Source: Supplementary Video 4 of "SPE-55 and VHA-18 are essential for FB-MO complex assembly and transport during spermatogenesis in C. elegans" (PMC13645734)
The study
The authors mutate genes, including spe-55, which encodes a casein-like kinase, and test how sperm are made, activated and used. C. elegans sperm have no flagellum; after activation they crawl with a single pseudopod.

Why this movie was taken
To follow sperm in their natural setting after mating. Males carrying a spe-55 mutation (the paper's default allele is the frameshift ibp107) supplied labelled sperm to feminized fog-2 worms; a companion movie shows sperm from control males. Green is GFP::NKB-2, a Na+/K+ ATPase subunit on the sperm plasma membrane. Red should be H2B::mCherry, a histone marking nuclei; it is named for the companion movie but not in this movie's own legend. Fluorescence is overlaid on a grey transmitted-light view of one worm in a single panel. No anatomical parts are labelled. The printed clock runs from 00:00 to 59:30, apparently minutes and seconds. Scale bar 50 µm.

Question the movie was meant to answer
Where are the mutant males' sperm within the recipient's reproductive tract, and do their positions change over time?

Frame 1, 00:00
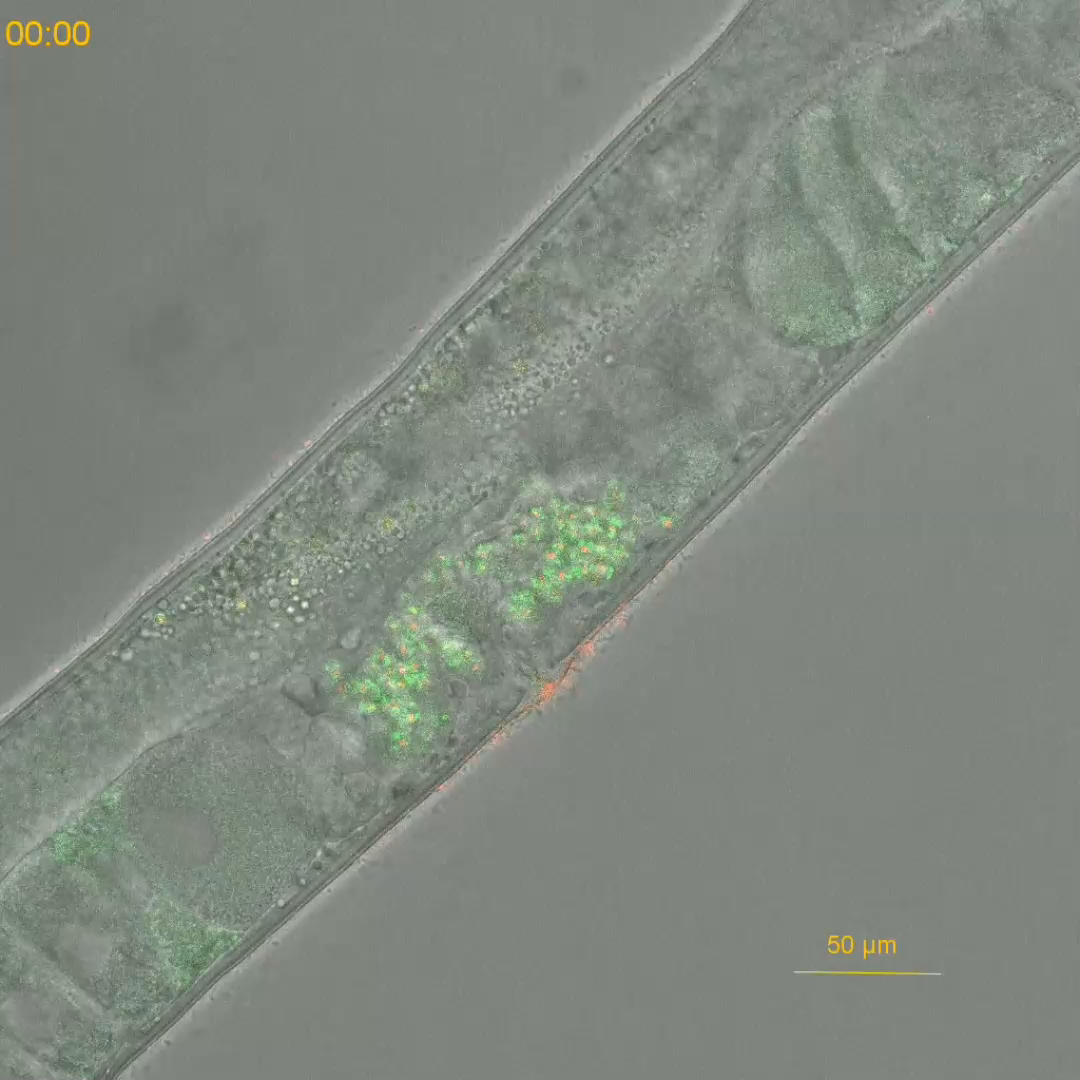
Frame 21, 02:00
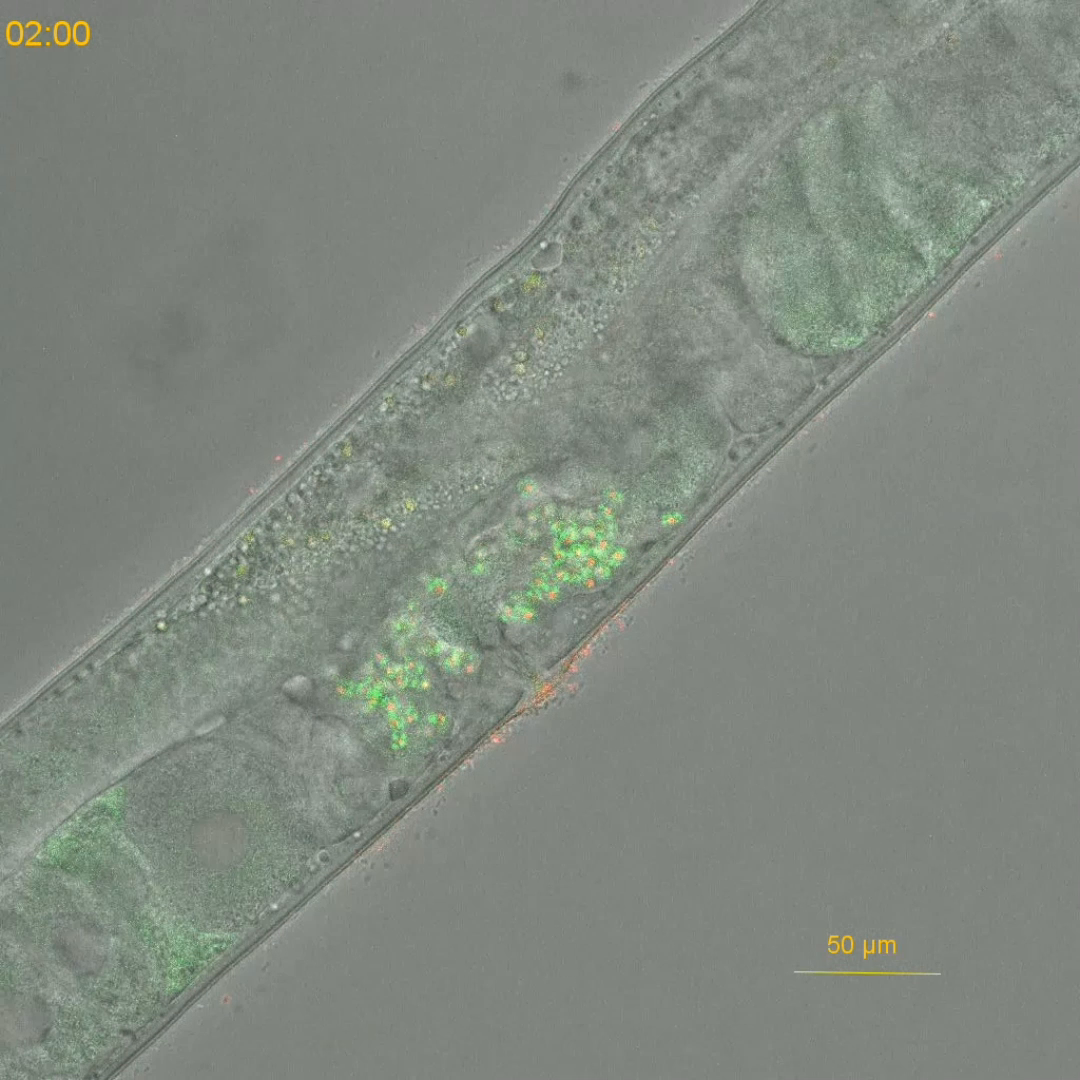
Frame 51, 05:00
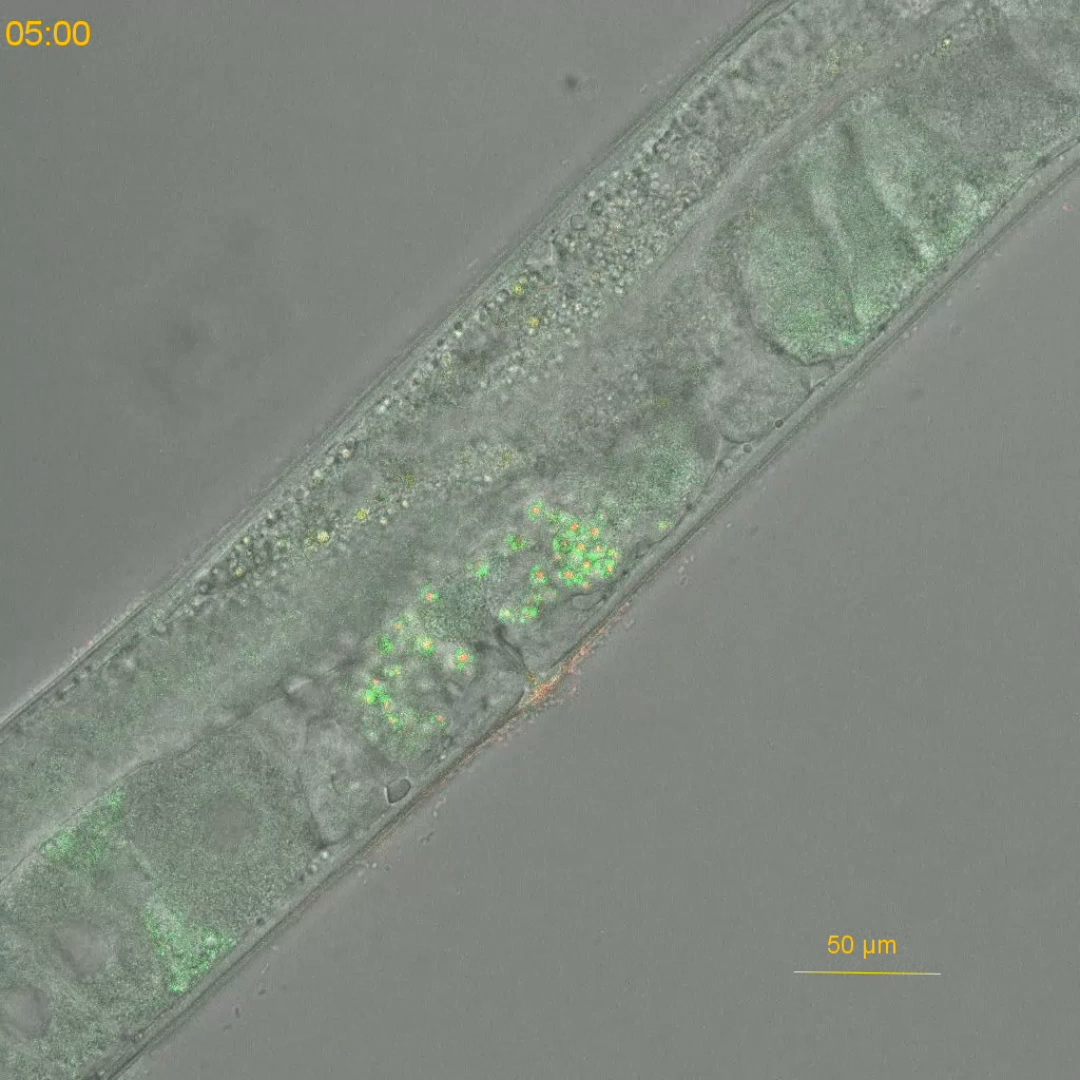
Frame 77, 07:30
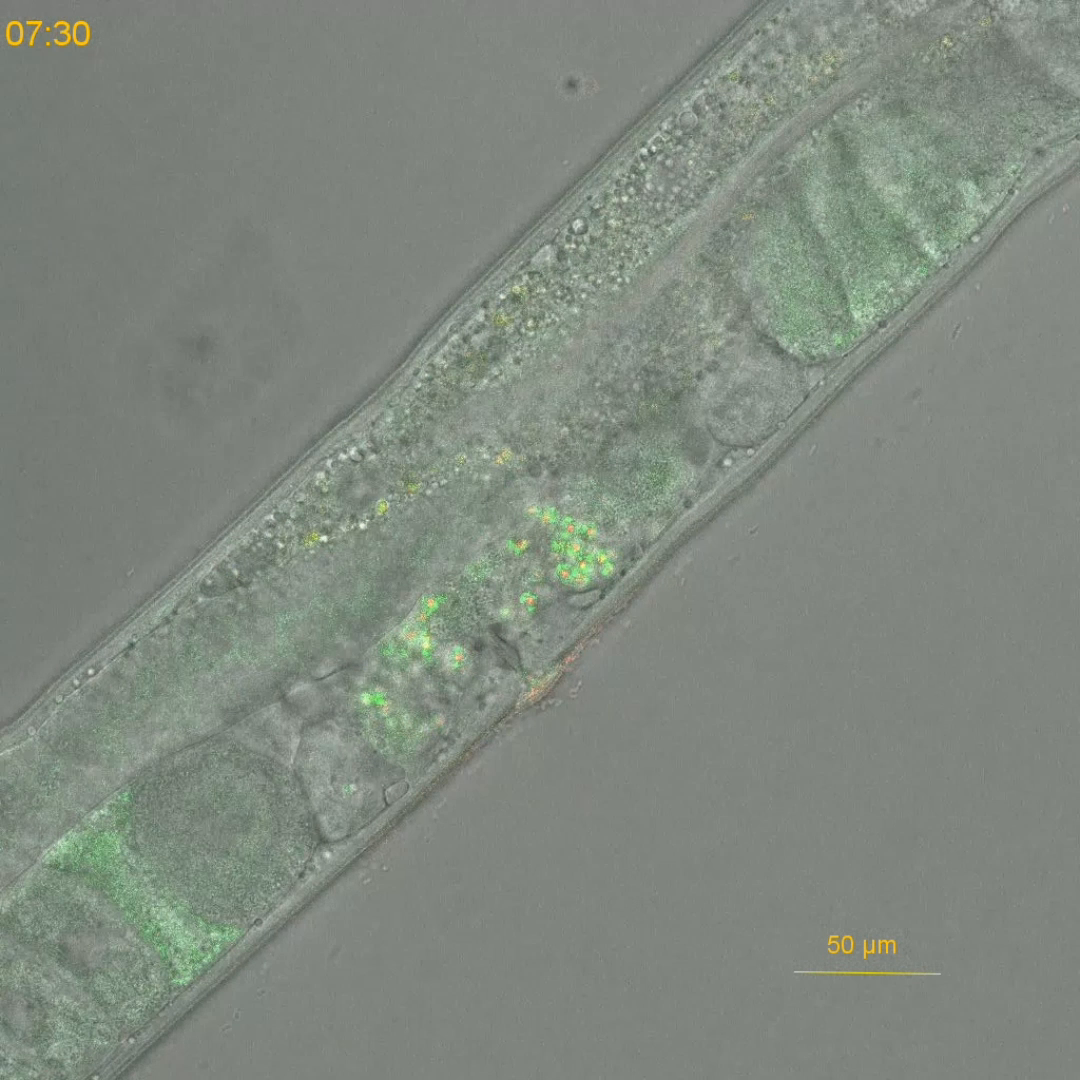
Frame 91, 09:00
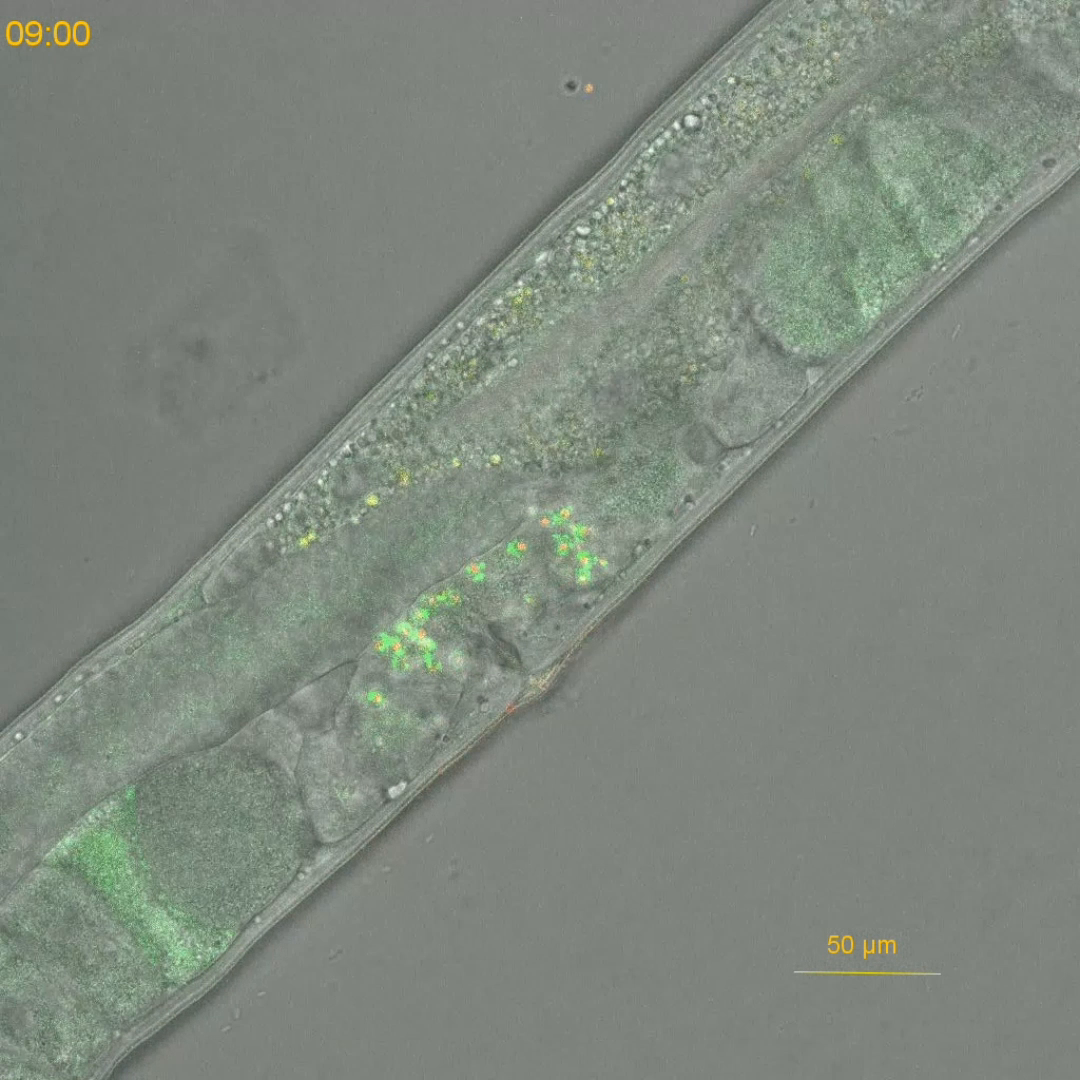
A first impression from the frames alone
Neither arm ovulates for an hour although the uterus holds many spe-55 sperm. Seen: both oocyte rows keep their order and neither leading oocyte enters a spermatheca between 00:00 and 59:30. The lower leading oocyte shows a distinct nucleus again late in the movie. Known: sperm-derived MSP triggers oocyte maturation and ovulation at a distance, and sperm that cannot crawl can still signal. Immobility alone therefore does not obviously predict silent oocytes. Inference: spe-55 loss may also reduce MSP release, or the block may lie further back, at activation or sperm quality. The companion control worm ovulates while being imaged, which makes mounting a weaker explanation. This is one worm per genotype.

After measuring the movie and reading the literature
Eggs ripen but stay stuck before the spermatheca
In one worm whose mutant-male sperm sat in the uterus, no egg left the one readable ovary arm for an hour, yet the eggs there were not silent: the first lost its nucleus and later showed one again without moving, and the next moved its nucleus to one side, rounded up and lost it about 48 minutes after the first.

What is untested comes first: one worm, one readable arm, two oocytes, no unmated worm, and no test of why the egg stays put.

The first reader saw that neither oocyte row ovulates in the hour and suggested that spe-55 sperm may fail to release MSP, the signal that wakes oocytes. The lack of ovulation holds for the lower arm: 0 entries in 120 time points, with the leading oocyte and spermatheca drifting together by about 10 pixels. In the upper arm only a static front can be reported.

The oocytes are not silent. The second one in the lower arm keeps a central nucleus for about 50 minutes. Between 52 and 54.5 min the nucleus moves to the side away from the spermatheca, flattens and vanishes, and the cell rounds up. A smoothness measure goes from 0.46 to 0.78 within a minute, holds in all nine masks tried, and the focal plane is steady. My numerical rounding measure is only indicative, because the region touched the crop edge. The leading oocyte loses its nucleus at about 7-8 min and shows one again by 55 min. This case is weaker: the loss overlaps a focus drift, and some later values are intermediate. After refocusing, though, its neighbour's nucleus is visible and its own is not.

Nuclear breakdown with rounding is the standard first sign of ovulation, and failed entry afterwards is a known defect (PMC5148669). I infer that the second oocyte matured (88%) and that the leading one matured and was trapped (65%). The leading cell may instead have been arrested before the movie began.

The paper itself weakens the MSP proposal: unmated spe-55 hermaphrodites lay about 210 unfertilized oocytes against fewer than 20 in controls (Supplementary Fig. 1C). Those are self-sperm, and spermatid MSP is reduced, so a weaker signal remains possible. spe-60 mutants with immotile sperm also lay unfertilized oocytes (PMC12436626).

The control passes one oocyte at about 12-16 min and then none in the lower arm for about 33 min. One event against none cannot show a genotype effect. Mounting, levamisole or light is the ordinary cause of the block; sperm stranded away from the spermatheca is the interesting one (12%). The legend lists five worms. Scoring nuclear breakdown and entry separately in those worms, plus unmated ones mounted the same way, would decide. The passages found in the paper discuss these movies for sperm position only; Supplementary Fig. 2 does not show mated recipients.

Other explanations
1. Silent oocytes from absent MSP signal: about 4%. For: lower spermatid MSP. Against: the second oocyte's nuclear breakdown and Supplementary Fig. 1C. A reduced but present signal is not excluded.
2. The leading cell was already arrested or endomitotic at 00:00 and its nucleus cycles: about 25%. For: clear zones at 28-34 min, a nucleus again from about 52 min, no distal shift seen before the first loss, a granular plug between it and the row. Against: single oocyte-like nucleus at 0-4.5 min. Still means maturation without ovulation, begun earlier, and does not explain the second oocyte.
3. Focus drift hides nuclei: about 10% for the leading cell, under 5% for the second. For: drift at 5-10.5 min. Against: neighbour visible after refocus; steady plane at 52-56 min; result stable over nine masks.
4. Mounting or photodamage blocks entry: a cause of the best explanation rather than a rival to it. For: one worm; control also goes about 33 min without a lower transit. Against: control ovulated once.
5. Spontaneous maturation independent of sperm: about 10%. Unmated control needed.

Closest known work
Nearest opened: PMC5148669. Same: nuclear breakdown and rounding, then failed entry to the spermatheca, with endomitotic oocytes in proximal gonad. Differs: cause is a recipient formin mutation; wild type almost always ovulates normally in tricaine/levamisole. Left as new: the sequence in one wild-type-sheath (fog-2) recipient with immotile sperm held in the uterus.
PMC12436626 (opened): spe-60 mutants with immotile sperm lay about 65 unfertilized oocytes. Same: non-crawling sperm support ovulation. Differs: self-sperm, no movie.
PMC13535775 (opened): cites Deng 2025 that spermathecal neck contraction prevents ovulation in feminized worms; that paper was searched for and not found. Differs: no sperm.
PMC2893452 (opened): MSP signalling summary.
PMC7900825 (opened): feminized worms mated to spe-45 males, about gamete fusion.
PMC3561059 (opened): sperm guidance. PMC3219610 (opened): seminal fluid background.
PMC195972, PMC2120936: not in the open collection.

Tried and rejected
First drift script failed, replaced. Upper-arm nuclei not scoreable. Axis-ratio rounding is only indicative, because the region touched the crop edge at every time point. The granular body in the uterus may be an earlier ovulated oocyte; not resolved, not used. No open primary source found for the unmated maturation rate.

